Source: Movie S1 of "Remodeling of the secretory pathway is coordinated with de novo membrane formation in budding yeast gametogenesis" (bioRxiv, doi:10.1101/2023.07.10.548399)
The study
The authors follow organelles of the secretory pathway in sporulating Saccharomyces cerevisiae (SK1 background), in wild-type cells and mutants. During meiosis II a new membrane, the prospore membrane (PSM), is built inside the mother cell around each set of chromosomes and later becomes the spore's plasma membrane.

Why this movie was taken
It is the wild-type recording related to Figure 1E. Green is Sec13-GFP, a COPII coat protein marking endoplasmic reticulum exit sites (ERES), where transport carriers leave the ER. Red is mCherry-Spo20(51-91), a PSM marker. Living cells under an agarose pad were filmed by super-resolution spinning-disk confocal microscopy (SCLIM); stacks of about 50 planes, 0.2 µm apart, were deconvolved and shown as maximum intensity projections. One panel, two colours merged, 51 frames. The frame interval is not stated, and no clock or scale bar is visible in the first and last frames.

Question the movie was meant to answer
Where are ERES relative to the PSM, and do their number, brightness or position change over the recording?

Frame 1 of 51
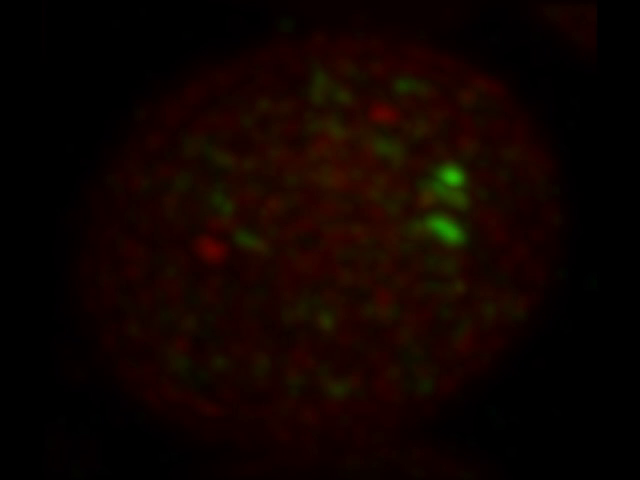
This is a diploid yeast cell in meiosis, about to build four new plasma membranes inside its own cytoplasm. COPII coats, marked by Sec13-GFP, bud carriers from the ER at ERES. Cargo and lipid then pass through the Golgi, and post-Golgi vesicles are known to fuse at the outer faces of the meiosis II spindle pole bodies to start each PSM, which expands around a nuclear lobe and closes. Spo20(51-91) binds acidic lipids, notably phosphatidic acid, and so reports this membrane. The experiment asks whether the ER exit machinery is rearranged as PSM demand rises.

The cell appears to be at or just before PSM initiation: the PSM marker forms two distinct compact foci, well apart, with no cups or rings, over a weak haze in the cytoplasm and at the cell edge. These foci are probably nascent PSMs at spindle poles, but no pole marker confirms it, and four would be expected. Sec13 is uneven, with a few intense sites clustered on one side and many faint ones scattered through the cell. The brightest are not beside a PSM focus; one weaker site lies near one, though projection could superimpose different depths. Sec13 also belongs to the nuclear pore, so some faint signal may be nuclear envelope.

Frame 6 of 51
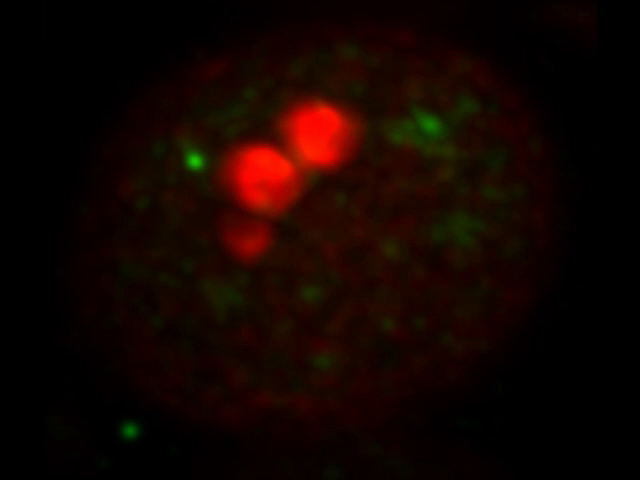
The cell is now adding membrane quickly to its PSMs, which supports reading the first two foci as nascent PSMs. Both grow from the start, slowly and then fast, into intense rounded bodies, probably caps or cups seen partly face-on as post-Golgi vesicles keep fusing with them. Spo20(51-91) rises on them, and its cytoplasmic haze starts to fade in the last frame, as expected if free probe binds the new acidic membrane. The two bodies come to lie side by side, perhaps because nuclear lobes or spindles reorient. Weaker foci flicker into view near the cell centre around frame 3, so more PSMs may be starting late; by frame 6 one third, weaker body is distinct beside the pair. A fourth is not resolved.

ERES do not gather on the growing membranes. Sec13 first shows about fifteen detectable sites, some passing near a PSM, then thins to about five, mostly faint, scattered or on the far side. This could be COPII loss or bleaching. A small sharp spot beside the PSMs matches one outside the cell and is well under the size of most ERES, so it is probably a drifting particle.

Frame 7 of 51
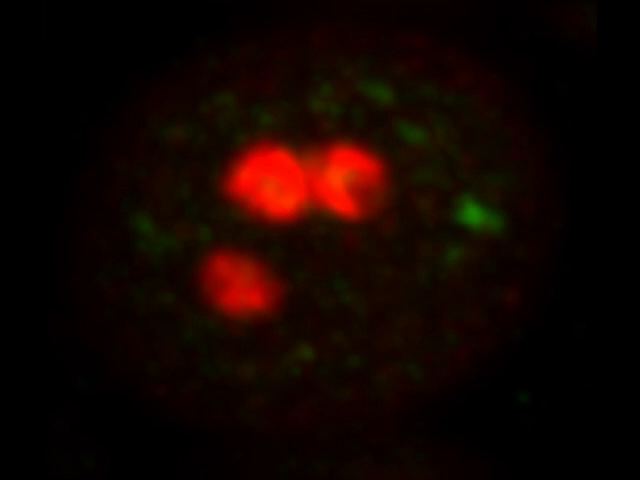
The PSMs are now shaping into open cups, which supports the earlier guess of caps seen partly face-on. One of the two large bodies shows a C-shaped profile with a dim interior, its mouth facing away from its neighbour. The neighbour has only a slightly dimmer centre, probably because it is tilted toward the viewer. In other work a protein coat at the PSM rim holds the mouth open while vesicle fusion extends the wall around a nuclear lobe; neither coat nor nucleus is labelled here. If the two cups lie back to back, they may belong to different spindles. The third PSM enlarges, brightens and separates from the pair, so it seems to be catching up. A fourth is still not resolved.

ERES stay sparse. The small sharp spot beside the PSMs is gone after one frame, as expected of a drifting particle, and the brightest Sec13 lies well beyond the cup's mouth. A faint Sec13 tint over the cups could be ERES or nuclear pores at another depth, or channel overlap, so it does not show recruitment.

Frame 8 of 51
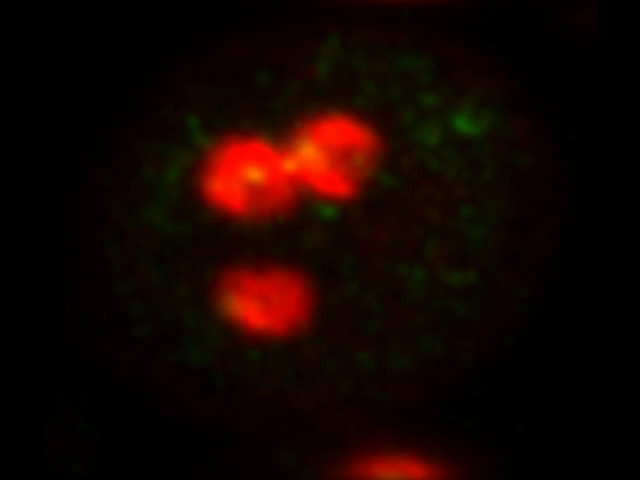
The PSMs keep extending as cups, and the left one of the pair now shows a dim interior opening on one side, which supports the earlier view that it was a tilted cup. Its neighbour's walls have lengthened around a wider lumen, and the pair has turned slightly, probably with the nuclear lobes they enclose. The third PSM also broadens but still lacks a clear mouth. A fourth remains unresolved; the new PSM signal at the frame border lies outside this cell and probably belongs to a neighbour.

Sec13 now forms discrete spots over the pair: one within the left cup, one between the cups and one at the base of the right cup, with another site just outside its wall. Such localized spots make channel overlap less likely than I suggested for the earlier faint tint. They may be ERES approaching the PSMs, but nuclear pores or projection remain possible. The brightest distant site has faded or moved, while many faint sites persist across the cytoplasm, so gathering is partial at most.

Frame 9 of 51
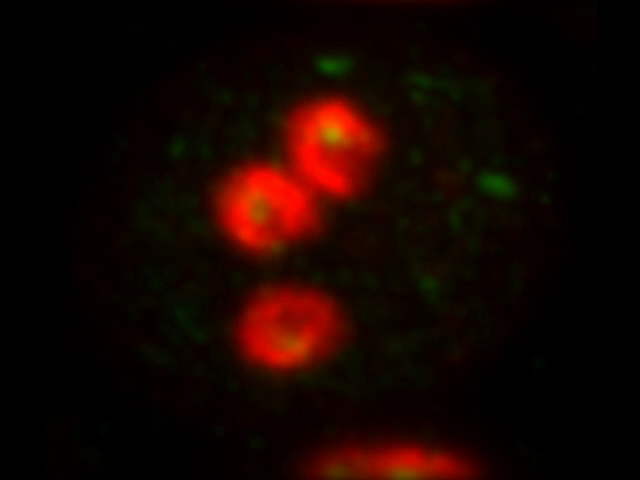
The third PSM has now opened into a ring with a dim centre, so all three visible PSMs have a curved wall around a lumen, as expected if each is extending around a nuclear lobe. The pair has also shifted and turned again, probably carried by the lobes and spindles. A fourth is still not resolved.

Each of the three PSMs now has a Sec13 spot within its outline: two near the lumen and one toward the wall of the third. The earlier spot between the pair is gone. Recurrence in all three makes chance overlap in the projection less likely and strengthens the idea that ERES are present inside forming spores, where local ER export could supply the growing membrane. Nuclear pores remain possible, though in other work most are left outside the PSMs during meiosis II. Recruitment is still incomplete: two bright compact ERES lie well outside the PSMs, toward the cell periphery, with faint sites elsewhere.

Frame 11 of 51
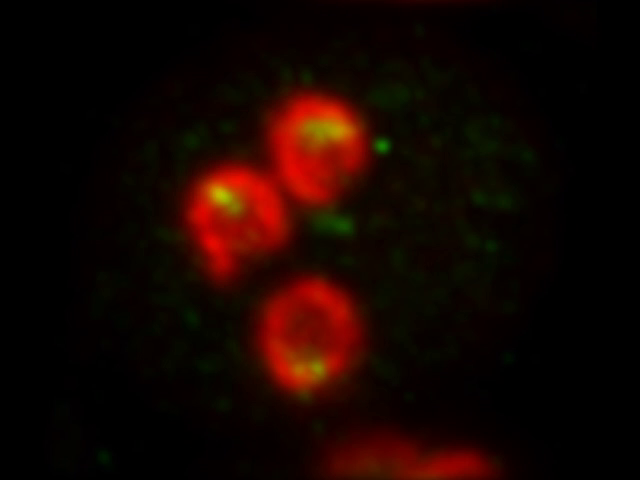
The PSMs keep growing from cups into larger sacs, and local ER exit now seems to be building up within them. All three outlines enlarge, with the upper and third ones elongating. The left one extends one wall into a tail beside its apparently open side, probably a cup lip seen edge-on, though a hidden fourth PSM could contribute. Spo20(51-91) looks less intense along the walls while its total over the PSMs still rises, so the probe is probably spread over more membrane.

Sec13 remains within all three outlines and is stronger than before. The upper PSM's spot intensifies, then broadens into a patch; the left one's signal shifts from one wall to the opposite end; the third holds two small sites near its outer end. This persistence with rearrangement fits mobile or re-forming ERES inside forming spores. Outside, the bright peripheral ERES is lost from view and only a dim one lies between the PSMs; a small sharp spot beside the upper PSM is particle-sized and probably not an ERES. The balance is shifting toward the PSMs, but movement cannot be distinguished from disassembly and new assembly.

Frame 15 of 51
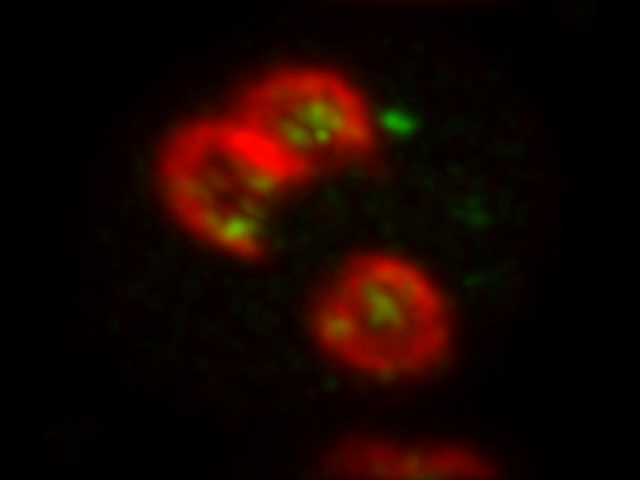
The PSMs are now deep, wide cups, and each appears to enclose several ERES instead of one or two, so forming spores are probably building their own set of ER exit sites. The left PSM's walls lengthen into a U that opens toward the cell centre, and the upper one opens roughly the same way, weakening my back-to-back reading. Inward-facing mouths fit the known growth from the spindle poles around nuclear lobes. The intense Spo20(51-91) zone between them is probably overlapping walls. A small Spo20(51-91)-positive body appears in the mother cytoplasm at frame 13, lies against the upper PSM's rim at frame 14 and is then no longer distinct. It may be a membrane fragment or late PSM precursor joining the cup, though fusion is not shown.

Sec13 in the left PSM goes from one elongated patch to several spots along the wall and across the lumen. The upper PSM now holds a cluster, and the third a central patch plus a wall-side spot. These sites rearrange every frame, as expected of dynamic ERES. Meanwhile scattered Sec13 outside thins, leaving one bright site beside the upper PSM. This contrast favours redistribution, by capture or local assembly, over bleaching alone.

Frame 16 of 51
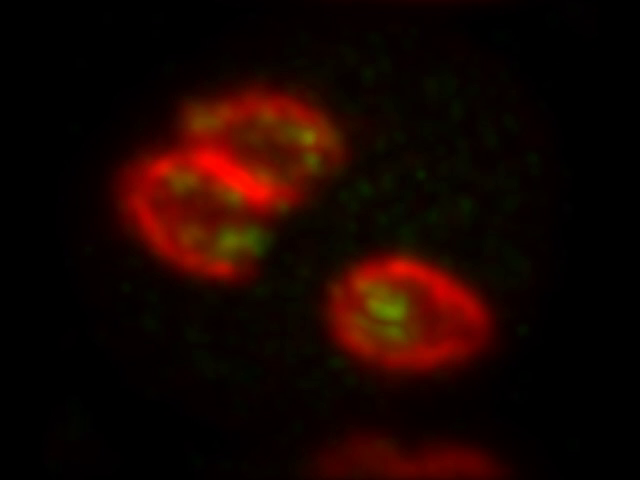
The PSMs are lengthening around wider lumens, and almost all concentrated Sec13 now lies within their outlines, so ER exit is becoming largely a property of the forming spores. The third PSM stretches from a rounded ring into an oval tapering away from the pair, though some of this may be rotation. The pair shifts together toward the cell edge, still pressed along the intense shared zone.

ERES rearrange again within each PSM. The upper cluster resolves into two spots near the inward-facing end plus a patch at the opposite corner. The left PSM carries spots along its walls, and its strongest patch sits at the open mouth, partly beyond the lip. This could be ER spanning the opening, and perhaps entering, but projection cannot prove passage. The third PSM's sites concentrate toward the pair. The bright ERES beside the upper PSM is gone, leaving only faint scattered Sec13 outside; it may have disassembled or been captured, since no entry is seen.

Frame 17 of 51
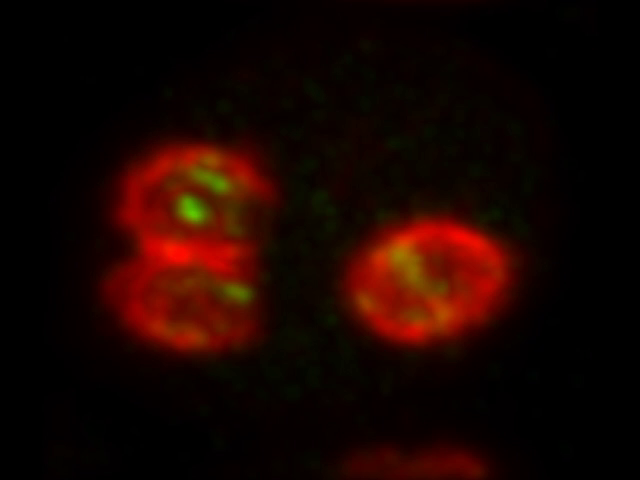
The forming spores keep their ER exit sites while the whole set turns together. The pair swings down one side of the cell as the third PSM moves up on the other, and all turn the same way, so the nuclear lobes or the whole cell probably rotated. This makes much of the apparent shape change a matter of viewing angle: the third PSM loses its taper, and the pair's shared zone looks shorter and less intense. The pair's walls remain weakest toward the cell centre, consistent with mouths still open there.

Within this turning set, Sec13 sharpens in the upper PSM into a compact lumenal site and an elongated one near the wall, both brighter than its earlier spots. ERES may be enlarging or coalescing there; overlap could make neighbours look like one site but should add little to its peak in a maximum projection. The left PSM, now the lower one, keeps its main site near the mouth but no longer projecting beyond the lip, while the third's central patch spreads into dimmer sites. Outside, Sec13 stays faint and scattered, so the enrichment inside persists despite rotation.

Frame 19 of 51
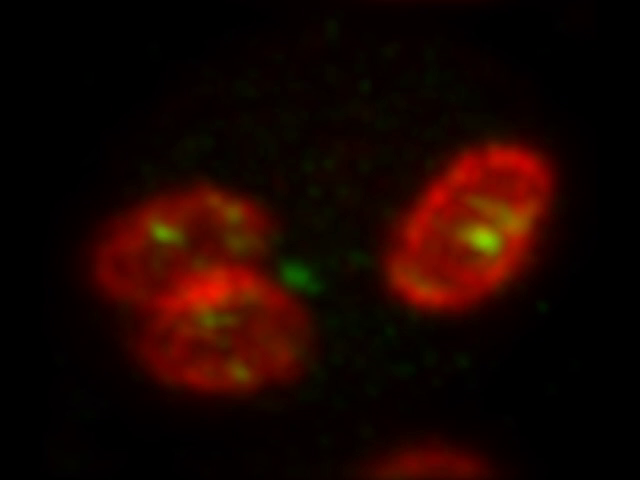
The forming spores keep concentrating and remodelling their ER exit sites, but the mother cytoplasm can still hold a prominent one. A compact Sec13 site appears just outside the center-facing side of the pair and persists, tightening as it does, so Sec13 is not yet confined to the PSMs. It may have assembled there, risen into view from overlap, or be the lower PSM's former mouth site left outside; no exit is seen.

Inside the third PSM, the diffuse Sec13 patch resolves into several sites, then one intense site beside a dimmer streak, suggesting ERES assembly or coalescence. The upper PSM's sites dim and then one brightens again, so its loss was not lasting; the lower PSM retains smaller sites.

The set keeps turning the same way. The third PSM looks longer, and the lower one now has a rounder outline with a wall toward the cell center. This could reflect continued extension, even approaching closure, but rotation may simply have hidden the mouth.

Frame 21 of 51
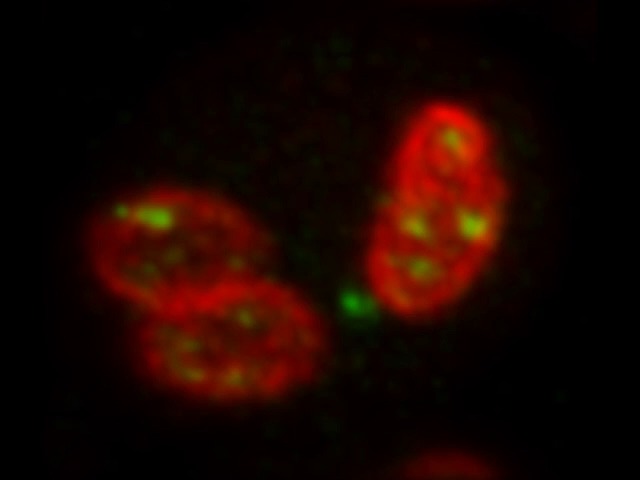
The forming spores keep remodelling their ER exit sites, and the elongated third PSM may be two. It lengthens, develops a slight waist and shows a narrower loop at its outer end with its own wall, joined to a wider lumen below. The long-missing fourth PSM may be emerging from behind it as the set turns, so some of the growth I credited to the third could be this overlap; a folded single PSM remains possible.

Its dominant Sec13 site first peaks, then gives way to about four smaller sites, one in the narrow loop. This suggests ERES splitting or disassembling and re-forming, or stacked sites separating with rotation. The upper PSM's site dims, then returns brighter and elongated, while the lower's sites redistribute. The pair's center-facing walls look more continuous, fitting near-closure.

The compact outside ERES crosses the gap to the inner end of the third PSM but stays outside, perhaps carried by the rotation; capture is not shown.

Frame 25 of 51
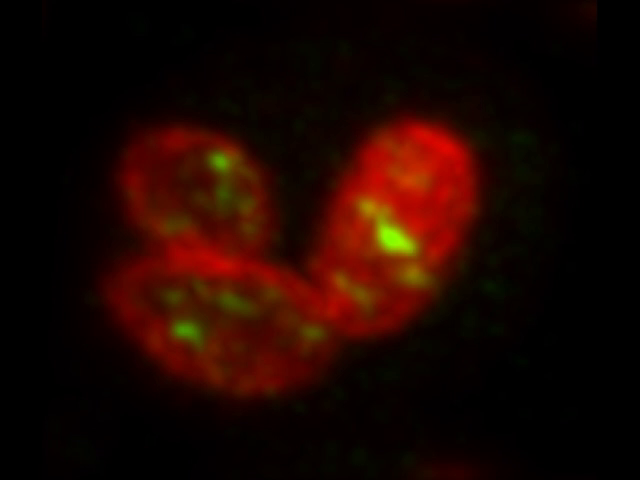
The mother cytoplasm has now lost its last prominent ER exit site, leaving concentrated Sec13 almost wholly within the PSM outlines. The outside ERES stretches and dims, briefly tightens and brightens at the third PSM's inner end, then abruptly leaves only a faint patch, which also goes. Because the PSMs look nearly continuous, COPII disassembly is perhaps likelier than capture, though a hidden mouth or overlap could mislead.

Inside, ERES keep remodelling. In the third outline an intense site re-forms, persists and becomes the brightest in the cell, flanked by smaller ones. A maximum projection does not sum sites at different depths, so this brightness probably means a larger or denser COPII assembly. The lower PSM steadies one main site among several, while the upper's shifts toward the cell center and spreads into a string.

The third outline widens, and its outer half is brighter in Spo20(51-91), at first as a rounded domain with its own wall. This fits a separate fourth PSM richer in probe or nearer the objective; overlap alone would not simply add brightness. The lower PSM lengthens in view and meets the third, while the upper swings back, so the earlier one-way turning has not continued.

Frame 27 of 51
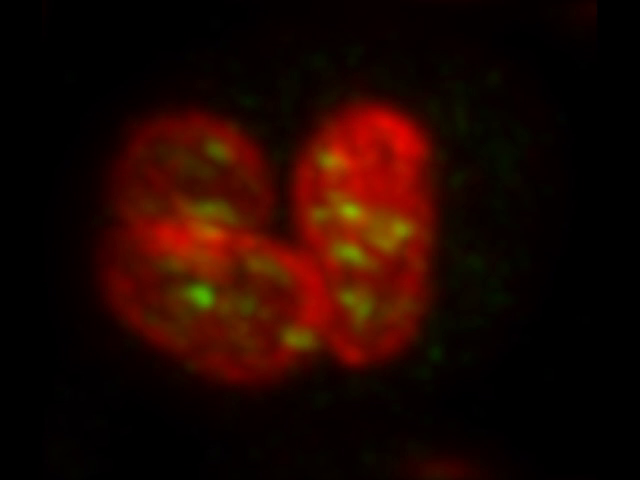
The forming spores are redistributing ER exit activity among more sites rather than losing it. Within the third outline, the single dominant Sec13 site first gives way to two intense sites and a weaker one in a row across its width, then to five or six dimmer sites spread along its length. ERES splitting or COPII disassembly with new assembly could do this, but the outline also turns upright and lengthens in view, so stacked sites may simply have separated. Its outer half now shows a small dim lumen and a wall-side ERES, modestly favouring the hidden fourth PSM.

The lower PSM keeps its compact main ERES, evidence that some sites outlast their neighbours' remodelling. Another site lies at its wall facing the third. The upper PSM's main site dims while a patch forms near the shared zone, where overlap leaves its owner uncertain. The lower PSM's end wall looks stronger and continuous, compatible with closure but also with tilt. Sec13 outside stays faint, so the enrichment within the PSMs holds.

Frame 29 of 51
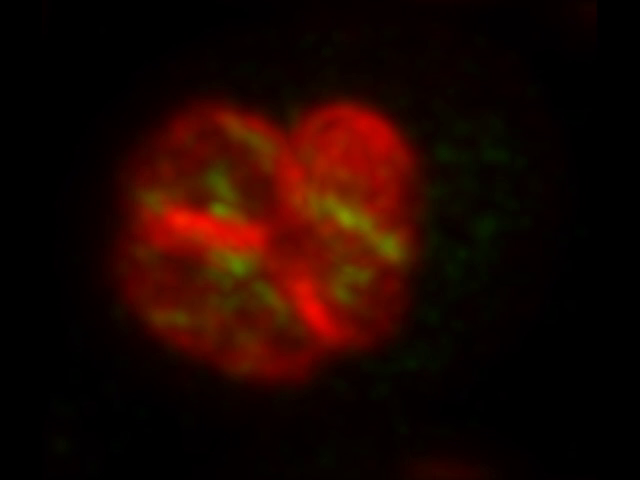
The forming spores are packing together into a compact group while their ER exit sites briefly intensify and then look more diffuse. The cleft between the upper PSM and the third outline narrows until they touch. Straight, intense Spo20(51-91) bands now mark the walls between the upper and lower PSMs and between the lower and third, probably two apposed membranes seen edge-on. This could mean PSMs pressing against one another as they fill out, though rotation into profile would also sharpen the bands; closure is still not shown.

Sec13 first gathers into a very intense site midway along the third outline and compact sites in the upper and lower PSMs. All then give way together to dimmer patches and streaks, while total Sec13 in the cell falls only about a tenth. COPII sites may be coalescing and dispersing, but a simultaneous change in every outline could also be blur from movement during the stack. The lower PSM's long-lived main ERES is no longer distinct.

In the third outline, a Sec13 band lies where the brighter rounded outer part meets the dimmer inner lumen, compatible with a separate fourth PSM. Outside, Sec13 remains faint.

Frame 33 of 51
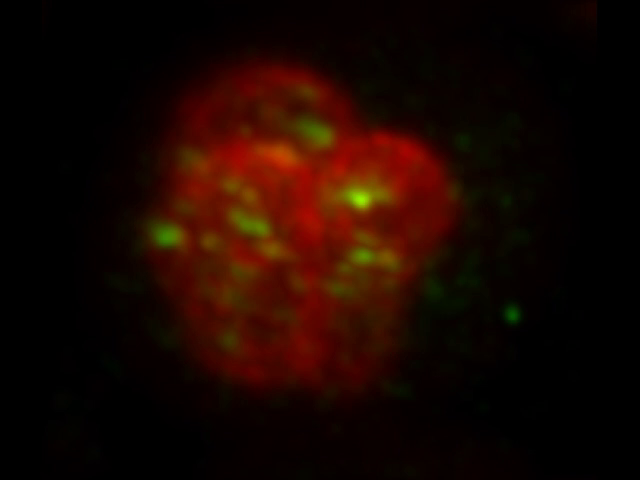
The forming spores now hold many ER exit sites each, and the fourth PSM has become the better reading of the third outline. Its bright outer part first forms a rounded body with its own wall, so the group shows four lobes, then swings outward, leaving a notch where it meets the dimmer part; each part comes to hold its own ERES. An intense Sec13 site there breaks into a cluster, re-forms as two elongated sites, then separates into one per part. This fits mobile or reassembling COPII sites, with rotation pulling apart sites that overlapped in view. The lower PSM gains many small sites around a larger one.

The straight Spo20(51-91) bands dim and broaden as the group turns, as expected of apposed walls leaving edge-on view, so their intensity does not measure pressing.

The enrichment inside is not absolute. One Sec13 site appears just beyond the lower PSM, then brightens at its edge, perhaps a mother ERES or one rotating into profile. Another spot, far from the PSMs, moves a long way between frames and is much smaller than the ERES, so it is probably a particle outside the cell.

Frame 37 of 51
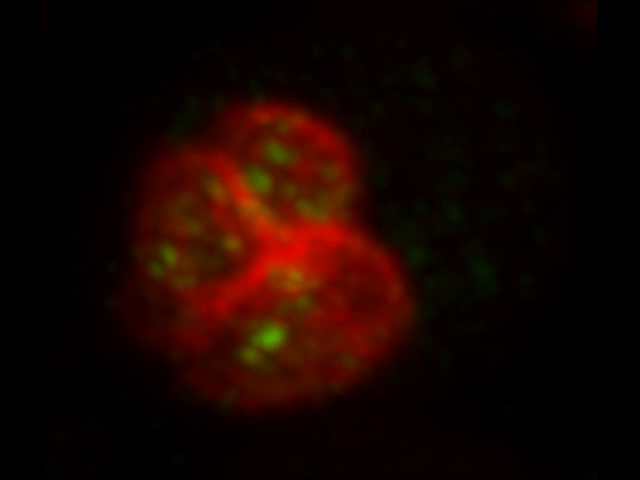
The forming spores now look like separate, rounded compartments, each with its own population of ER exit sites. As the group turns, sharply between the last two frames, its Spo20(51-91) walls come into profile, first as a T and then as a Y-shaped junction between three full bodies. A dimmer margin beside them may be the fourth PSM, though identities are hard to carry through this turn. The smooth, continuous outlines fit closed PSMs rounding up, but closure cannot be proved in projection.

Sec13 is distributed differently among the bodies: two carry many small sites, while the largest keeps one intense site with smaller neighbours, after rows and clusters there re-formed from frame to frame. This suggests continuing COPII remodelling, with rotation separating overlapping sites. Total Sec13 and Spo20(51-91) fall together as the group turns and its outline shrinks, so depth and overlap are likelier causes than COPII loss.

The ERES at the lower PSM's edge is no longer distinct there, so it may have rotated inside the outline. The small remote spot jumped well beyond the PSM group and vanished, supporting an extracellular particle. Mother cytoplasm keeps only faint specks, so the enrichment inside the PSMs persists.

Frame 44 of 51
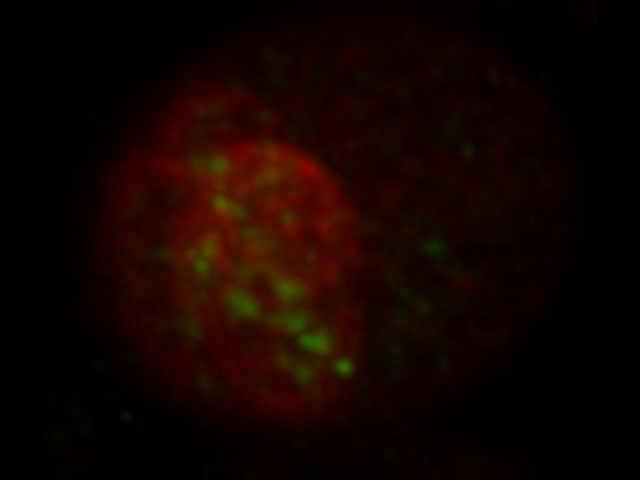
The forming spores keep active ER exit sites while their arrangement settles, and four PSMs can now be told apart. After one abrupt turn the Y-shaped junction gives way to a small body at the top, a long one at the side and a large front outline. By the last two frames the front outline resolves into a round body, with a curved wall around nearly its whole edge, lying over a longer one that extends past its notch. With the top and side bodies this makes the expected four.

ERES near the notch intensify and elongate over several frames, joined by a compact site by the margin, then break into a dimmer chain of about five. COPII disassembly with new assembly fits, though another slight turn could separate overlapping sites.

In the latest frame Spo20(51-91) falls by about a quarter on the PSMs while its haze in the mother cytoplasm roughly doubles and the cell's total hardly changes. Bleaching or display scaling would not move the two in opposite directions, so probe is probably leaving the membranes, perhaps as acidic lipids on their mother-facing side change. The mother shows few, weak Sec13 specks; the bright spot that jumped along her periphery is particle-sized.

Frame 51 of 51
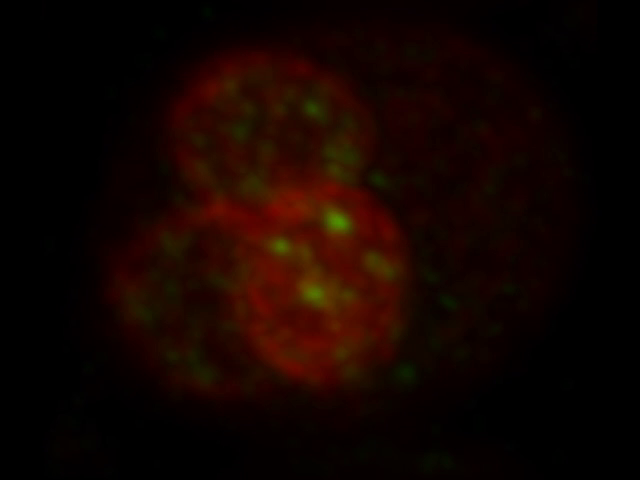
The forming spores end the recording as distinct rounded compartments, each holding its own ER exit sites. The group turns gradually: the upper PSM emerges from behind the front one, whose long outline shortens to a near-circle, leaving three rounded bodies around a Y-shaped junction. Their continuous walls fit closed PSMs, though projection cannot prove closure. The fourth body seen over the front outline just before is probably now eclipsed by the turn. The front body's brighter Spo20(51-91) does not by itself show overlap, because a maximum projection does not sum membranes.

COPII sites keep remodelling inside. One very intense Sec13 site flares in the upper PSM and soon gives way to dimmer ones, another appears briefly at the junction, and the front body goes from two main sites to a column of four, then a looser group.

Spo20(51-91) still marks the walls, but they dim further before partly recovering, and the mother haze stays at more than twice its earlier level. The probe's shift from membrane to mother cytoplasm therefore lasted to the end.

The mother keeps only weak or transient Sec13 specks. Over the movie, concentrated ERES have shifted from mother cytoplasm to the PSM interiors, by capture, local assembly or both.

